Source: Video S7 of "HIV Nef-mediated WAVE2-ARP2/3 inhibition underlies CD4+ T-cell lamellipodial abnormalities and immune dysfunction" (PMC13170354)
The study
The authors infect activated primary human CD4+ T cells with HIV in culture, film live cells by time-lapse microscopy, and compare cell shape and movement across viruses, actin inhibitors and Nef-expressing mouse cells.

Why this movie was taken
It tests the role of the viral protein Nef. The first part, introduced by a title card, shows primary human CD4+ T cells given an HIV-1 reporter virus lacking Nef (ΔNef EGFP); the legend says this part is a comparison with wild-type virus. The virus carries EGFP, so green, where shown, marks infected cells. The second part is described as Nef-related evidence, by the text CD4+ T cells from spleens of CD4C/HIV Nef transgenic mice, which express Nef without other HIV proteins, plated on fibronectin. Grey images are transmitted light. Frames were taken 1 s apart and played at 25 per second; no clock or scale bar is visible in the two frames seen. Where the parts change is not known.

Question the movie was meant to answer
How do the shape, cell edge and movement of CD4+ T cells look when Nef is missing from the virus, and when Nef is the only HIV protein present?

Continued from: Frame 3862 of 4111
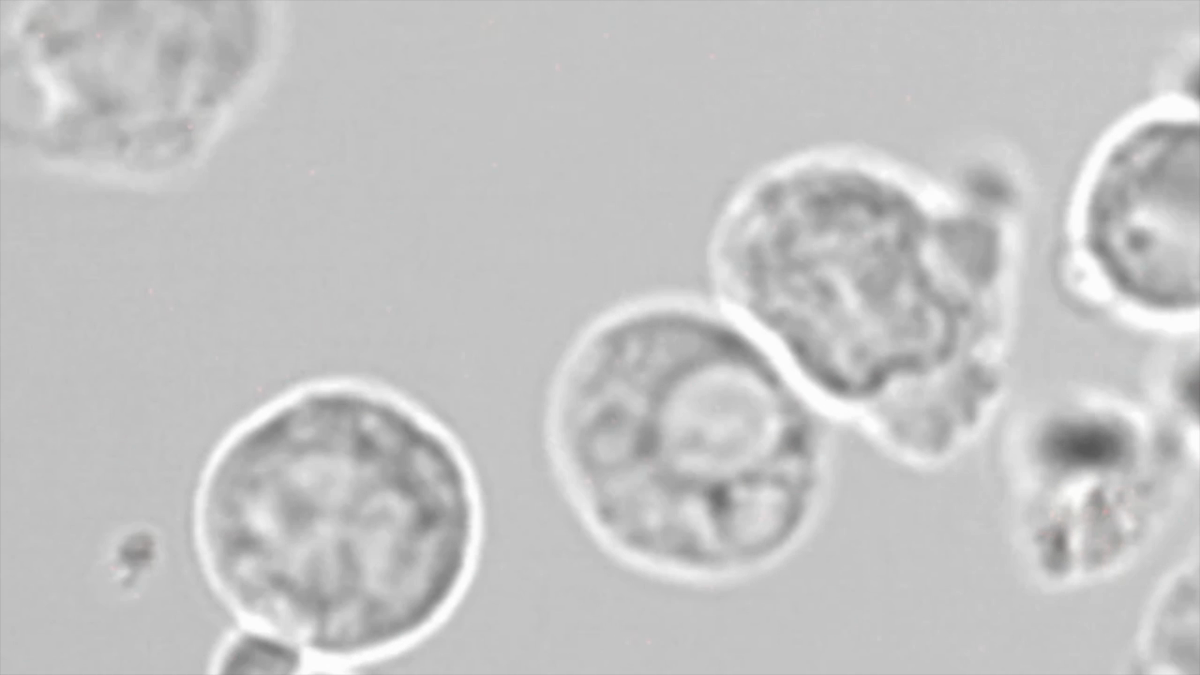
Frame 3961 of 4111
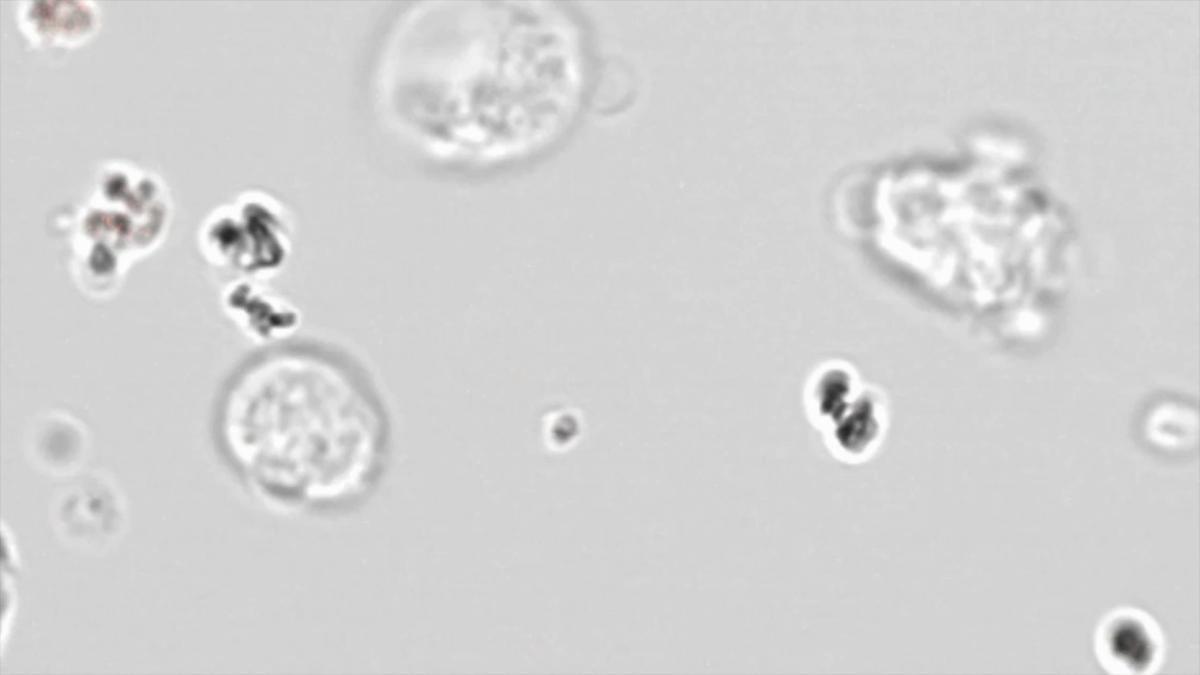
The most active presumed Nef-transgenic cell in this new field reshapes almost continuously while travelling more than two cell widths, much of it probably passive. Loose particles move the same way at a broadly similar pace, while dark clumps and a large granular cell stay put. It starts elongated with a ragged sheet at one end, then gathers knobs on its down-drift side, becomes angular and compact with lobes around its margin, and ends as a wedge with a broad ragged front and a smooth rear lobe. Rac–Arp2/3 actin probably makes the frills and myosin II pressure the smooth lobes, although rolling could carry both around the outline.

The smaller cell briefly grows folded frills and a basal lobe with little travel, then rounds up as its drift quickens, suggesting that lost fibronectin adhesion let it go. The stationary granular cell keeps a smooth outline and a small clear bleb, so it may be swollen and dying.

Ruffling without lasting polarity remains compatible with Nef, but without a control weak attachment explains it equally well.

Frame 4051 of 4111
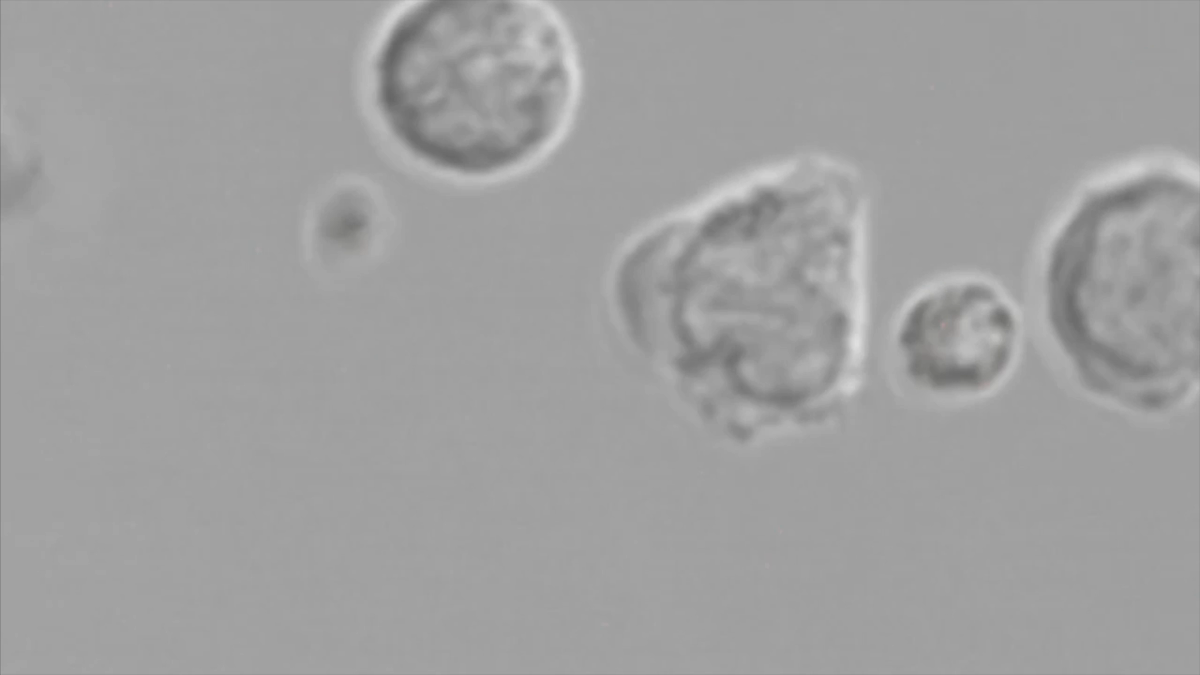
The most active presumed Nef-transgenic cell runs two kinds of protrusion at once. On one side it keeps a smooth, organelle-free dome with a sharp border against the granular cytoplasm. On an adjoining side it raises a thin, ragged frill after the clear lobe there disappears. The dome looks like a bleb filled by myosin II-driven pressure, and the frill like Rac–Arp2/3 actin. However, the clear lobe first sat where the frill is now, so the cell may have partly rolled rather than built a new lobe.

The cell shifts more than half its width away from the dome, while a smooth round cell barely moves. It meets a small granular cell, then parts from it with a straight, quiet edge facing it. These unequal movements make uniform drift less likely than before, though weak adhesion still allows passive movement. A third cell also changes its marginal folds, so ruffling without a stable front recurs. That would suit Nef, but no control isolates its effect.

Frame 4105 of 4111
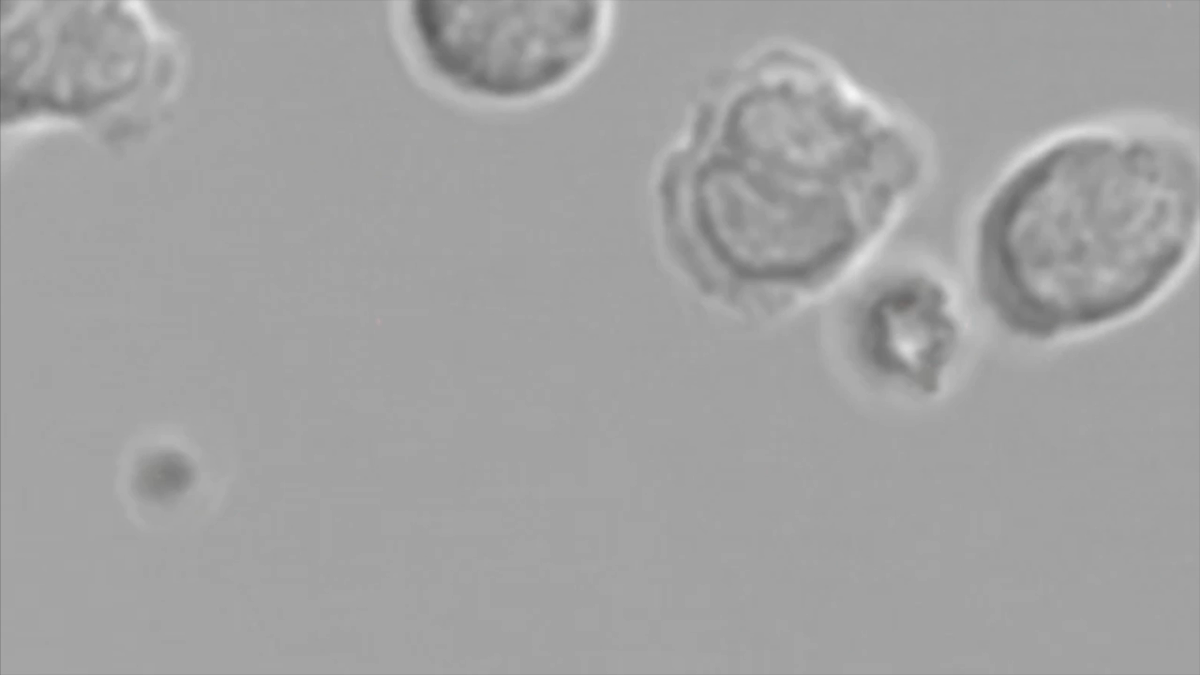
The most active presumed Nef-transgenic cell dismantles and rebuilds its protrusions around a persistently quiet edge. The organelle-free dome disappears as the cell narrows into a bean shape. A clear lobe later bulges from the base and gives way to frills, which end on the side away from the small granular cell. This turnover suits transient myosin II-driven blebs alternating with Rac–Arp2/3 ruffles, so my last note overstated the dome's persistence. A cleft divides the cell's interior, perhaps an indented nucleus or a cytoplasmic fold; a myeloid cell remains possible.

The body shifts almost half its width. A smooth round cell moves the same way, but the granular cell shows little net shift and a loose particle goes the opposite way, so uniform flow does not explain it. The granular cell becomes ragged, possibly dying or tumbling, while the larger neighbour elongates and carries a smooth crescent.

Ruffling thus persists without lasting polarity where Nef is presumably the only HIV protein. Without a non-transgenic control, that is compatible with a Nef effect, not proof of one.

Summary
T cells crawl when Rac–Arp2/3 actin pushes one front, myosin II pulls in the rear and integrins grip the substrate. Human cells infected with ΔNef virus (EGFP-positive, presumably ΔNef throughout, to about frame 2320) polarised and crawled in most fields, advancing roughly 20–60 µm relative to neighbours in stretches of 60–110 frames (211–274, 1121–1219, 1373–1485, 1625–1709). Their fronts kept changing, from ragged fans and spikes to brief pointed tips and groups of smooth, bleb-like lobes (1240–1282, 1478–1548), while a knobbly uropod trailed. EGFP-negative neighbours also crawled, with spikes and frills.

After the title (about 2340–2460), the presumed Nef-transgenic mouse cells stayed mostly round, while a few ruffled vigorously. One moved its veil around its margin (2755–2854). A drifting cell pushed out two spherical lobes on a neck and then further clear lobes (2906–3193). Another turned its protruding end while keeping its rear (3480–3557). Later active cells alternated frills, knobs and smooth lobes without a lasting front (3697–4105). Drift makes much of the mouse travel weak evidence of crawling. The actin and myosin roles are inferred from shape; no molecule was imaged.

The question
Partly. Without Nef, infected cells polarised, spread and crawled, much like EGFP-negative neighbours, but bleb-like lobes still formed at the front, so Nef is not needed for all of the edge defect. No long, thin horn persisted, whereas the companion movie of intact EGFP virus shows infected cells with long horns and clustered blebs; that supports a role for Nef, though the fields are selected. With Nef as the presumed only HIV protein, active mouse cells still protruded and some blebbed, but veils and lobes shifted around the margin and sustained, tapered crawling was not clear. That is compatible with Nef disturbing the front. The movie cannot show that Nef is the cause: it contains no wild-type infected or non-transgenic mouse cells, and species, viability and probably adhesion differ. The stated 1 s spacing is doubtful, since a clock in the companion uninfected movie advances about 1.9 s per frame, so speeds per second are unsafe.

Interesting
1. Veils moved along the margin of mouse cells: around one end while the body moved little (2755–2854), and from the end to the shoulder to the other side while a smooth rear was kept (3480–3557). Travelling actin waves could do this, if local Rac activation spreads along the cortex. Moderately sure of the relocation, because the retained rear in the second case argues against rolling; unsure of the mechanism. Test: image LifeAct and a Rac sensor with a surface landmark, with and without a Rac or Arp2/3 inhibitor, in transgenic and control cells.

2. Smooth, organelle-free lobes and frills replaced one another both in a ΔNef-infected cell that stayed polarised (1478–1548) and in mouse cells (2906–2969, 4051–4105). This suggests a switch between pressure-driven blebs and branched actin. Nef may shift the balance without being essential, or weak adhesion may. Moderately sure of the sequence. Test: image membrane and F-actin, inhibit myosin II or Arp2/3, vary fibronectin density, and score lobes blind in ΔNef, wild-type and uninfected cells.

3. A vacuolated infected cell left an EGFP-negative neighbour and carried a beaded cluster at its rear (2108–2143). It could be uropod membrane, retraction remnants, adherent debris or possibly virus particles gathered at the uropod. Low confidence. Test: label Gag, membrane and a uropod marker, and follow the beads as the cell turns.

